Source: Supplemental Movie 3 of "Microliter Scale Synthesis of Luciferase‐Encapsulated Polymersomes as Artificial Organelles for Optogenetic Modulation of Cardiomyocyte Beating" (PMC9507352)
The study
The authors enclose Gaussia luciferase, an enzyme that emits blue light when given its substrate coelenterazine (CTZ), in polymer vesicles (polymersomes). They test these as artificial organelles inside cardiomyocytes derived from human induced pluripotent stem cells (WTC-11 line). The cells carry channelrhodopsin-2 (ChR2), a cation channel opened by blue light, fused to the reporter EYFP.

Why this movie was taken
Other experiments followed calcium with a dye; this one films mechanical beating directly. ChR2-transduced cardiomyocytes in a 2D culture were incubated with luciferase-loaded polymersomes for 24 h and washed, then filmed continuously. CTZ was added by hand after about 15 s of baseline. One brightfield panel in greyscale; no fluorescent marker is shown, so neither the polymersomes, the EYFP nor the emitted light is displayed. Scale bar 100 µm. No clock is printed; frame interval and total duration are not given. Many frames in the file are repeats (1434 frames).

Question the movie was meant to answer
Does the mechanical beating of the cells, in rate or amplitude, differ before and after CTZ is added?

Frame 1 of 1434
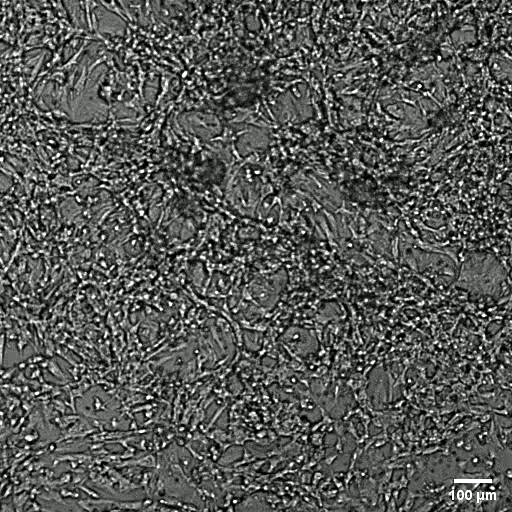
These human iPSC-derived cardiomyocytes form a nearly continuous sheet, packed into dense, granular networks with elongated strands running between smoother, flatter areas, which are probably thinly spread cells or cell-free gaps. Cardiomyocytes of this immature kind usually beat without a pacemaker: the membrane depolarises spontaneously, L-type calcium channels open, the sarcoplasmic reticulum releases more calcium, and the sarcomeres shorten. Gap junctions normally pass the depolarisation from cell to cell, so a connected sheet like this one could contract together and tug on its passive neighbours.

The experiment adds a second route to depolarisation. CTZ should cross the cell and polymersome membranes and be oxidised by the enclosed luciferase. The blue light would then open ChR2 nearby, letting in cations, mainly sodium with some calcium. A modest inward current could bring each beat forward, whereas a strong, sustained one could inactivate sodium channels and weaken or stop beating.

At this point the sheet is in its baseline, before CTZ, so luciferase has no substrate and any beating should be intrinsic. The cells look attached and well connected, without widespread rounding or detachment after 24 h with polymersomes. One still frame cannot show whether they are contracted or relaxed, or how fast they beat.

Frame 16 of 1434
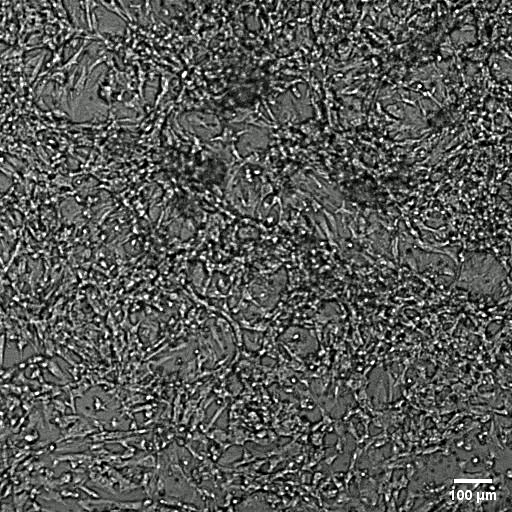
The cardiomyocyte sheet is finishing the relaxation of a beat that began before the recording. At frame 1 the packed strands and thick clusters still hold about a quarter of the shortening of a full beat, and this decays smoothly almost to nothing by frame 16. Such a tail is expected as the sarcoplasmic reticulum takes calcium back up, cross-bridges detach and stretched elastic elements return the cells to their resting length. The movement left is only a fraction of a micrometre across most of the sheet, so cell borders and the smooth patches seem to stay still.

No new contraction starts here. If the file plays in real time at about 30 frames per second, which is not stated, the interval lasts half a second and lies within diastole. One relaxation tail gives no rate, but it shows that the cells beat before CTZ, without any luciferase light. They presumably do so by their own slow depolarisation between beats, although the brightfield lamp could also weakly open ChR2.

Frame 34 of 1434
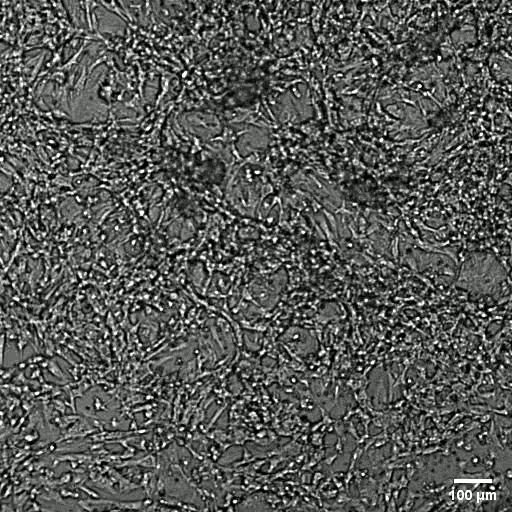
The cardiomyocytes contract together in one complete beat. Shortening starts just before frame 25, peaks at frame 28 and is about three-quarters reversed by frame 34. The packed strands and thick clusters move most, by up to about 4 µm, while the average over the sheet is only about 1 µm; the elongated cells along the lower margin barely move. Different clusters are pulled in different directions, as expected when many anchored cells shorten at once and the weaker ones are stretched by their neighbours.

The sheet starts to move within a single distinct image across its width of more than 1 mm, so excitation must spread quickly, most likely through gap junctions, and no travelling wave can be resolved. The beat rises in a few file frames and stays above half its height for about eight, roughly a quarter of a second if the file runs at about 30 frames per second. This is early in the baseline, so the beat is intrinsic: calcium enters and is released, the sarcomeres shorten, and calcium is then pumped back. Little movement is normal for cells on stiff culture plastic or glass, where much of the work goes into tension.

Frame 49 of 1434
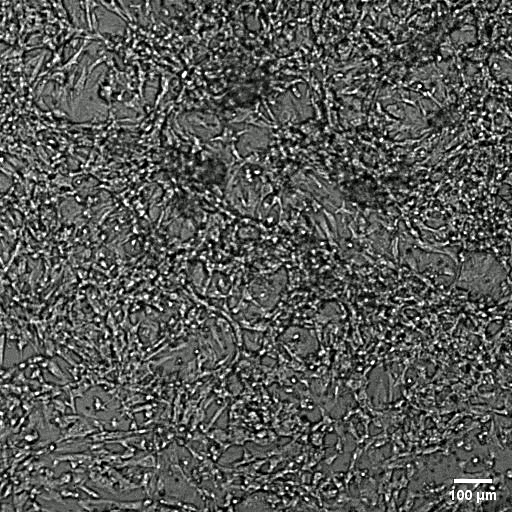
The cardiomyocytes finish relaxing and then rest, without starting another beat. About a quarter of the shortening remains at frame 34; it falls to an eighth by frame 37 and to almost nothing by frame 49. The last movement is a slow return of the packed strands and thick clusters toward their resting positions, in the same places that shortened before.

Relaxation is fast at first and then tails off. The fast phase probably follows falling calcium and detaching cross-bridges, and the tail probably reflects the last calcium uptake and the slow elastic recoil of cells stuck to each other and to the substrate. The cells then stay in diastole while their membranes presumably drift back toward threshold. The resting pattern at 49 closely matches the one before the beat, so the contraction was fully reversible. One beat gives no rate yet, and nothing here involves CTZ.

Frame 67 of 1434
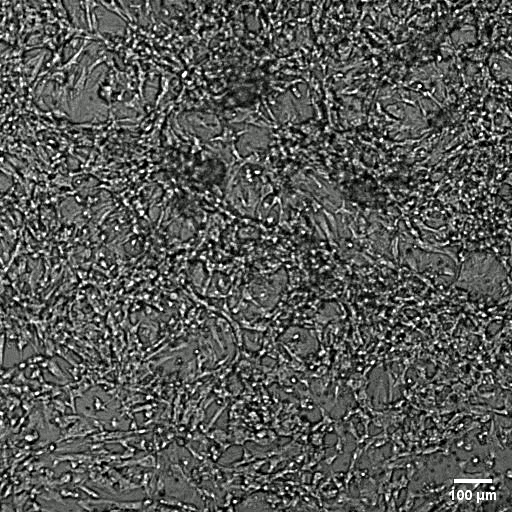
The cardiomyocytes beat a second time, which gives the first measure of their rhythm. Shortening begins near frame 57, peaks at 61 and is about four-fifths reversed by 67. It comes some 33 file frames after the first beat, about 1.1 s or 55 beats per minute if the file plays at roughly 30 frames per second. The same clusters and packed strands move, again by up to about 4 µm, and the whole sheet again starts within one distinct image.

The matching size and pattern suggest that the same tissue is activated by the same route each time, as expected of a coupled sheet that one pacemaking region could drive. The long rest between beats is when the cells slowly depolarise, helped by the funny current and calcium cycling in other immature cardiomyocytes. A small, steady inward current added in this phase would bring the next beat forward, so the interval is the quantity to watch when CTZ arrives.

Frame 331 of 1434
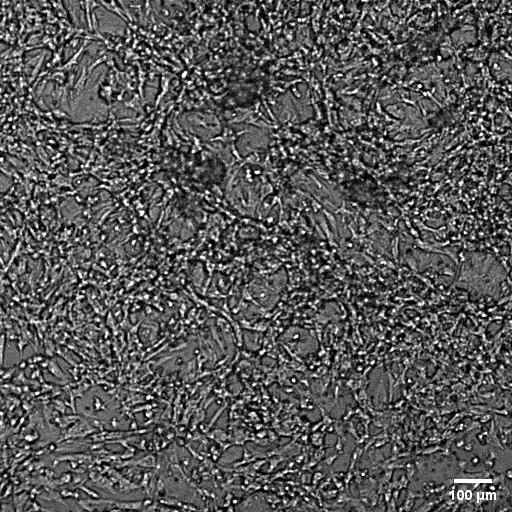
The cardiomyocyte sheet keeps a steady intrinsic rhythm, with eight beats over this stretch. Their spacing stays between 31 and 33 file frames, about 1.1 s or 56 beats per minute if the file plays at roughly 30 frames per second. So regular a rhythm fits one dominant pacemaking site driving a well-coupled sheet, rather than several foci competing. No beat is skipped and no extra beat intrudes.

Each contraction has nearly the same size, on average a little over 1 µm of movement and about 4 µm in the most mobile clusters. Each one relaxes before the next, so calcium is being cleared in time and no tension builds from beat to beat. The borders of the flat areas move less than the packed strands, which suggests that those areas are passive or firmly anchored. Frame 331 falls at rest, late in the relaxation of the beat that began near 315, which is why it looks like frame 67.

These beats give the baseline against which a ChR2-driven change in rate or amplitude can be judged. Nothing here marks CTZ addition.

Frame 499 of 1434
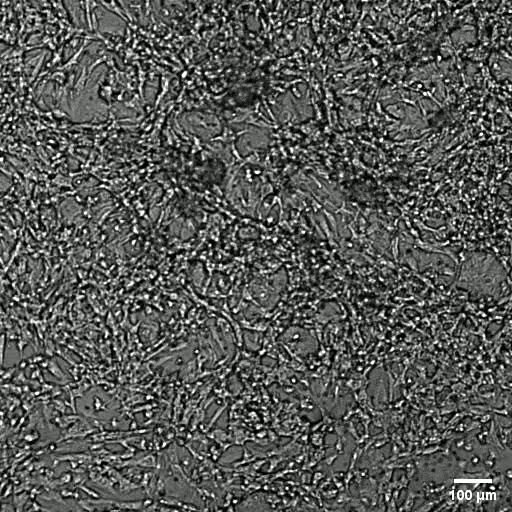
The cardiomyocyte sheet continues its baseline rhythm with five more beats, spaced 32 to 33 file frames apart and of unchanged size. Frame 499 lies in full relaxation, about 22 frames after the last beat began. The interval hardly varies over the fifteen beats recorded so far, by less than 2%, so even a modest acceleration should stand out.

The resting pattern has crept slightly since the start. The thick clusters and packed strands sit at rest in positions shifted by roughly a seventh of a beat's movement, partly in the direction in which they shorten. This could be a small rise in resting tension, but a slow focus change would also affect the tallest clusters most. It develops gradually through the baseline, so it is not a beat and has nothing to do with CTZ.

If the file plays in real time at about 30 frames per second, CTZ is expected from about frame 450, but no disturbance of the medium has appeared yet. Everything so far is intrinsic activity.

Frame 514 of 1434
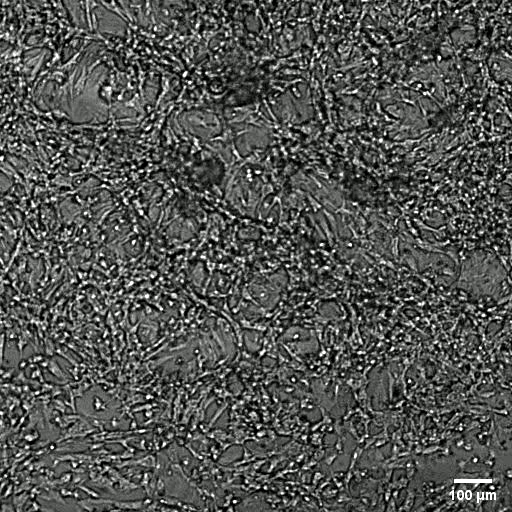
The cardiomyocytes are probably receiving CTZ now, and they beat on schedule while it arrives. A shadow spreads over the culture from one corner, bright bands ripple across the sheet, and a compact dark spot appears briefly before the view clears by frame 514. This sequence fits a hand-held pipette and a disturbed liquid surface bending the transmitted light, not bioluminescence. Beneath it, the packed strands shorten from about frame 508, some 32 frames after the previous beat, and at 514 the cells are still strongly contracted. So neither flow nor touch triggered an early beat or stopped the rhythm.

A second, smaller dark object appears in one of the flat areas lower in the sheet and is still moving at 514; it is probably material carried in with the liquid.

Luciferase can start making light only once CTZ has mixed through the medium and crossed the cell and polymersome membranes. ChR2 opens within milliseconds of adequate blue light, so substrate delivery probably sets the delay. An unchanged first interval is therefore expected. Flow, temperature or solvent could also alter later beats, so an early response would not by itself prove ChR2 activation.

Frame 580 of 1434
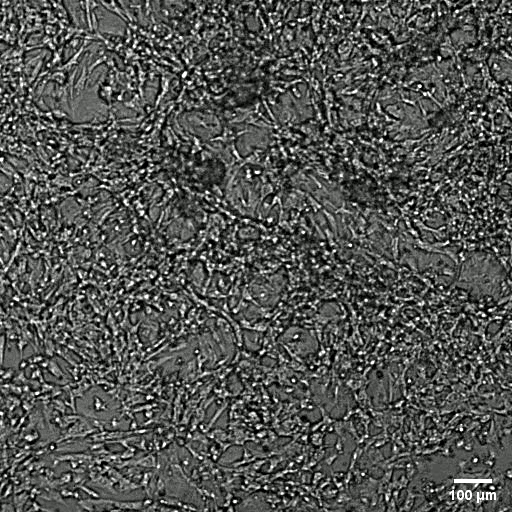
The cardiomyocytes start to beat faster about two seconds after the probable CTZ addition, if the file plays in real time. They first relax from the beat under way at 514 and beat again near frame 540, still at the baseline spacing of about 32 frames. The next beat comes only 22 frames later, near 562, which shortens the interval by about a third and briefly raises the rate from about 56 to 82 beats per minute. By 580 the sheet is relaxed again.

The delay fits CTZ mixing and entering the polymersomes before luciferase makes light. An inward ChR2 current would then depolarise the membrane during diastole and bring it to threshold sooner. Fusions of Gaussia luciferase with ChR2 do carry current when given CTZ in other cells (PMC3609769). Cooling or warming, solvent or a flow-induced stretch could also speed a sheet, but a pure jolt would more likely have advanced the beat during the disturbance itself.

The early beat is as widespread as before and slightly smaller, probably because calcium stores and channels had less time to recover. There is no contracture and no detachment. The dark object in the flat area drifts to its edge and comes to rest.

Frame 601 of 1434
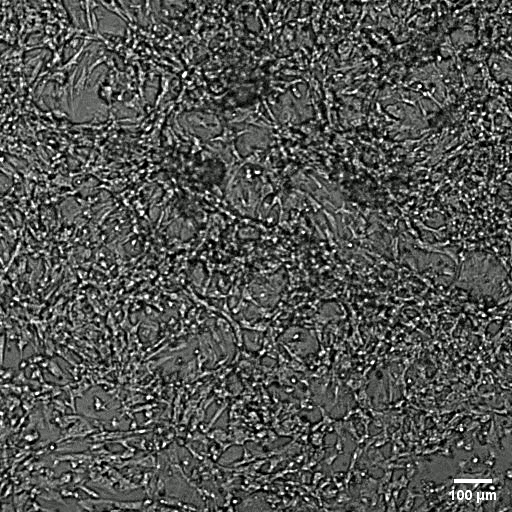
The cardiomyocytes beat again ahead of their baseline schedule, so the acceleration is not a single early beat. Shortening begins near frame 587, peaks around 592 and is about nine-tenths reversed at 601. It follows the previous beat by about 25 file frames, against 32 before CTZ, which corresponds to roughly 70 beats per minute if the file plays in real time.

The same clusters and packed strands move, by up to 3 to 4 µm, and the sheet still acts as one. The early beat therefore seems to come from faster pacemaking upstream of a still well-coupled sheet, rather than from a few cells firing independently. A ChR2 current that shortens the diastolic interval would do this: the resting phase shrinks while the twitch keeps its length of about a quarter of a second. The rhythm has already eased slightly from its shortest interval. Nothing in brightfield reports the light or the current, so the cause is inferred from timing.

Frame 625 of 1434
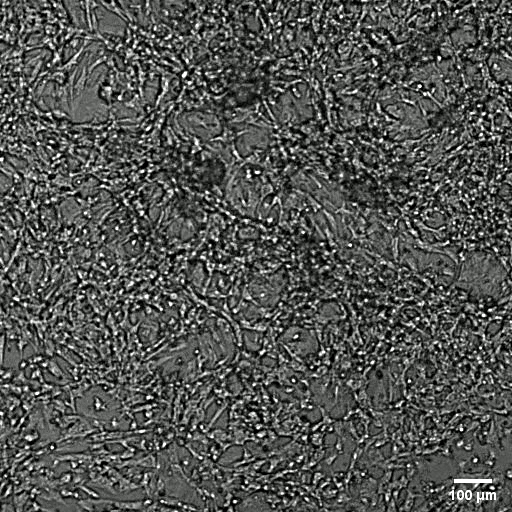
The cardiomyocytes produce a third early beat, roughly 4 s after the probable CTZ addition if the file plays in real time. Shortening begins near frame 612, about 25 frames after the previous beat, peaks at 616 and is almost reversed at 625. Three successive intervals of about 22, 25 and 25 frames, against 32 with hardly any variation before addition, show a real and lasting rise in rate of around a third or more.

The size of the contraction is close to baseline, with a little over 1 µm of average movement. A rise in rate without a rise in amplitude fits a depolarising current that brings each beat forward, more than a stimulus that strengthens each contraction, such as beta-adrenergic drive. In other monolayers of these immature cells, faster beating often leaves contraction unchanged or weaker (PMC7511828). The sheet still relaxes between beats, so the added inward current, if that is the cause, has not caused overt calcium overload.

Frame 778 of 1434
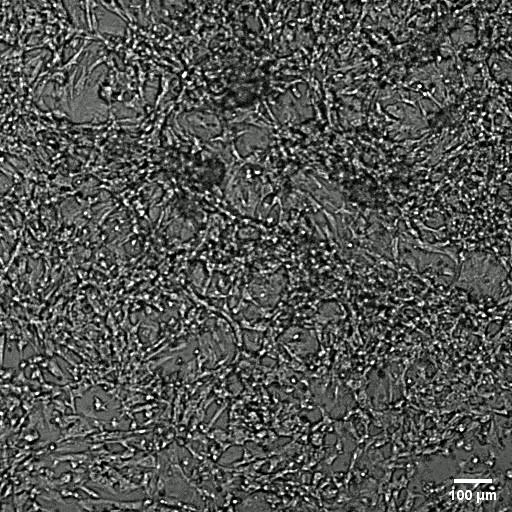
The acceleration fades while the cardiomyocytes keep beating, up to about 9 s after the probable CTZ addition if the file plays in real time. Five beats occur in this stretch, and their intervals lengthen from 27 file frames to about 30 and then 31, approaching the baseline of 32. The rate thus eases from about 66 to 58 beats per minute. All five contractions involve the same clusters, are close to baseline size, and relax fully. Frame 778 falls at rest after the beat that began near 760.

A gradual return is more than a single disturbed beat would give, and it suggests that the drive itself declines or that the cells adapt. Several processes could do this. ChR2 passes a smaller steady current after its initial peak under sustained light, and Gaussia luciferase typically gives a flash that falls as substrate or enzyme is used up. Voltage-gated channels and pacemaking currents may also adjust to a maintained depolarisation. A temperature or flow disturbance wearing off would look similar, so the time course alone cannot decide.

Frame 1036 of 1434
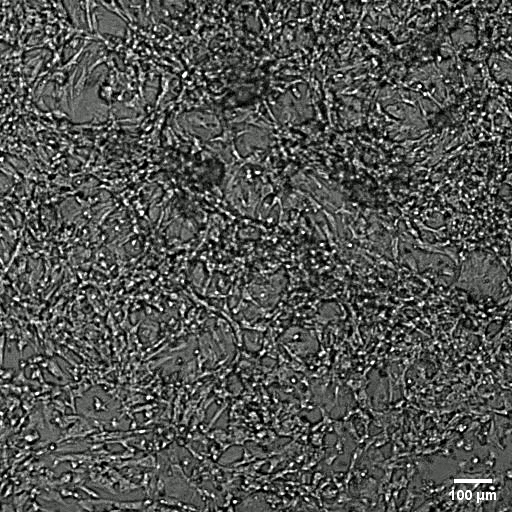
The cardiomyocytes settle back to a slow, regular rhythm, now about 18 s after the probable CTZ addition if the file plays in real time. Eight beats occur here, at intervals of 31 to 33 file frames at first and 33 to 35 later. The faster beating has therefore ended, and the rate is at or slightly below the baseline of about 56 beats per minute. Frame 1036 catches the sheet late in the relaxation of its latest beat, with about a quarter of the shortening left.

Contractions remain sheet-wide and about the same size as before. They seem to last slightly longer at half height, about nine frames instead of eight, as might follow from slower calcium removal, although a slight focus change could also broaden the trace. Luciferase may still be making some light, but any remaining ChR2 current no longer shortens the interval; the current may have fallen, or the pacemaking cells may have adapted.

The faint shadow that drifts across the flat area above is probably floating material, since the cells beneath it hold their places apart from their beats.

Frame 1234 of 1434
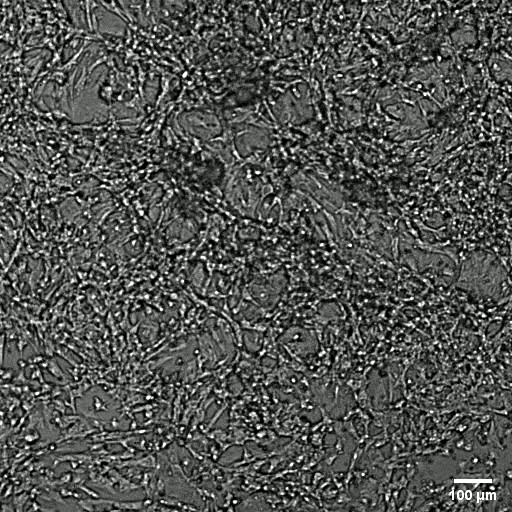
The cardiomyocytes keep a steady rhythm, about 24 s after the probable CTZ addition if the file plays in real time. Six beats occur at intervals of about 33 file frames, with very little variation, which is roughly 54 beats per minute and marginally slower than before CTZ. Frame 1234 catches the latest beat on its way down, with about two-fifths of the shortening left. Each contraction engages the same clusters and relaxes before the next.

Such regularity shows that automaticity and coupling between cells were not damaged by the addition, the polymersomes or any light they made. If ChR2 is still passing a small current, it no longer advances the beat. Free Gaussia luciferase typically gives a brief flash that fades as it inactivates, while slow CTZ entry into polymersomes might spread the light over longer. The rhythm cannot tell a vanished drive from a persisting one to which the cells have adapted. The slight slowing could be such an adaptation, or simply a cooler medium.

The faint shadow over the large flat area has gone, which supports floating material.

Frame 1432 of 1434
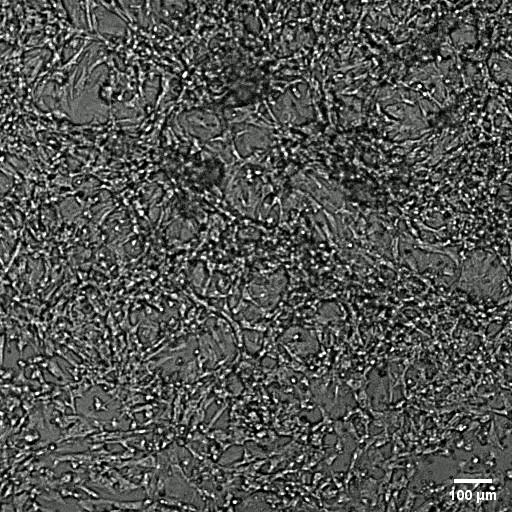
The cardiomyocyte sheet is still beating regularly at the end, about 31 s after the probable CTZ addition if the file plays in real time. Five beats occur at intervals of 33 to 35 file frames, about 52 beats per minute, and at frame 1432 the cells are well into another contraction. The rhythm is now some 6% slower than baseline, so the early acceleration has not returned.

Contractions remain sheet-wide and average just over 1 µm, perhaps 5 to 10% smaller than before CTZ and slightly longer. Those small differences could be physiological, but a slight focus or contrast change after liquid was added would also give them. The resting positions have crept by a similar fraction of a beat before and after addition, so no contracture can be tied to CTZ, and no cells detach.

The sheet therefore shows a temporary change in rate rather than a gain in amplitude. The likeliest drive is luciferase light opening ChR2, but this recording has no CTZ-only or vehicle comparison and shows neither light nor membrane voltage.

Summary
These cardiomyocytes form a patchy, anchored sheet that beats as one throughout the movie. Each contraction moves the packed strands and thick clusters by about 1 µm on average and up to about 4 µm, starts across the field of more than 1 mm within one distinct image, and relaxes before the next. CTZ adds a possible second trigger: luciferase in the polymersomes makes blue light, which opens ChR2 and lets in depolarising cations. The background gives about 15 s of baseline; the optical disturbance at frames 502–511 probably marks addition and implies about 30 frames per second, or 48 s in all.

Before addition, fifteen beats come every 32.3 ± 0.5 file frames (about 56 per minute). A beat during the disturbance and the one after it keep this spacing. Then, about 2 s after addition, the interval drops to 22 frames (about 82 per minute), followed by 25, 25, 27 and 30. It returns to baseline about 9 s after addition and ends slightly longer, at 33 to 35 frames (about 53 per minute). No contracture or detachment follows.

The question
Yes for rate, briefly; there is no gain in amplitude. The interval shortens by about a third soon after CTZ, far beyond the baseline variation of less than 2%, and recovers over about 7 s. The beats stay close to their earlier size: the average movement is about 6% smaller late in the recording, which a focus or contrast change from the added liquid could explain. The beats per minute depend on the assumed frame rate, but the relative change does not. Distinct images come only every third file frame, so single intervals are good to about a frame, and finer changes in twitch shape are uncertain.

The delay and the rise in rate fit luciferase light opening ChR2 and bringing each beat forward. This movie alone cannot prove that. CTZ without polymersomes, cells without ChR2 and a vehicle addition are needed, because flow, temperature or solvent could also speed beating. The brightfield lamp might itself weakly open ChR2. No frame shows luciferase light or ChR2 current. In the paper's separate luminescence movie, loaded cells light up after CTZ while unloaded cells stay nearly dark, which supports the first step only.

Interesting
1. The acceleration fades while light may persist. In the luminescence movie, emission peaks, falls to about half and then stays well above background. If that holds here, ChR2 desensitisation or adaptation of the pacemaking cells could end the response; otherwise falling light could. Confidence in the fading is high, in its cause low. Recording luminescence and membrane voltage together, with external blue light as a positive control, would separate these.

2. The rate rises without stronger contraction, and the first early beats are slightly smaller. This fits a depolarising current acting on pacemaking, with less time for calcium stores to refill. Confidence is moderate. Simultaneous calcium imaging and pacing at matched rates would test it.

3. Movement is uneven although timing is shared. Thick clusters move several micrometres, while elongated cells along one margin move less than half as much as the rest of the sheet. Those cells may be non-muscle or firmly anchored. Confidence in the pattern is high, in cell identity low; troponin staining and traction force microscopy would help.

4. A dark feature enters one flat area during the disturbance, shifts over the next few dozen frames, then stays to the end. It is probably settled material, perhaps CTZ precipitate or loosened debris. I am confident it arrived, not what it is. Vehicle additions and higher-magnification imaging would help.

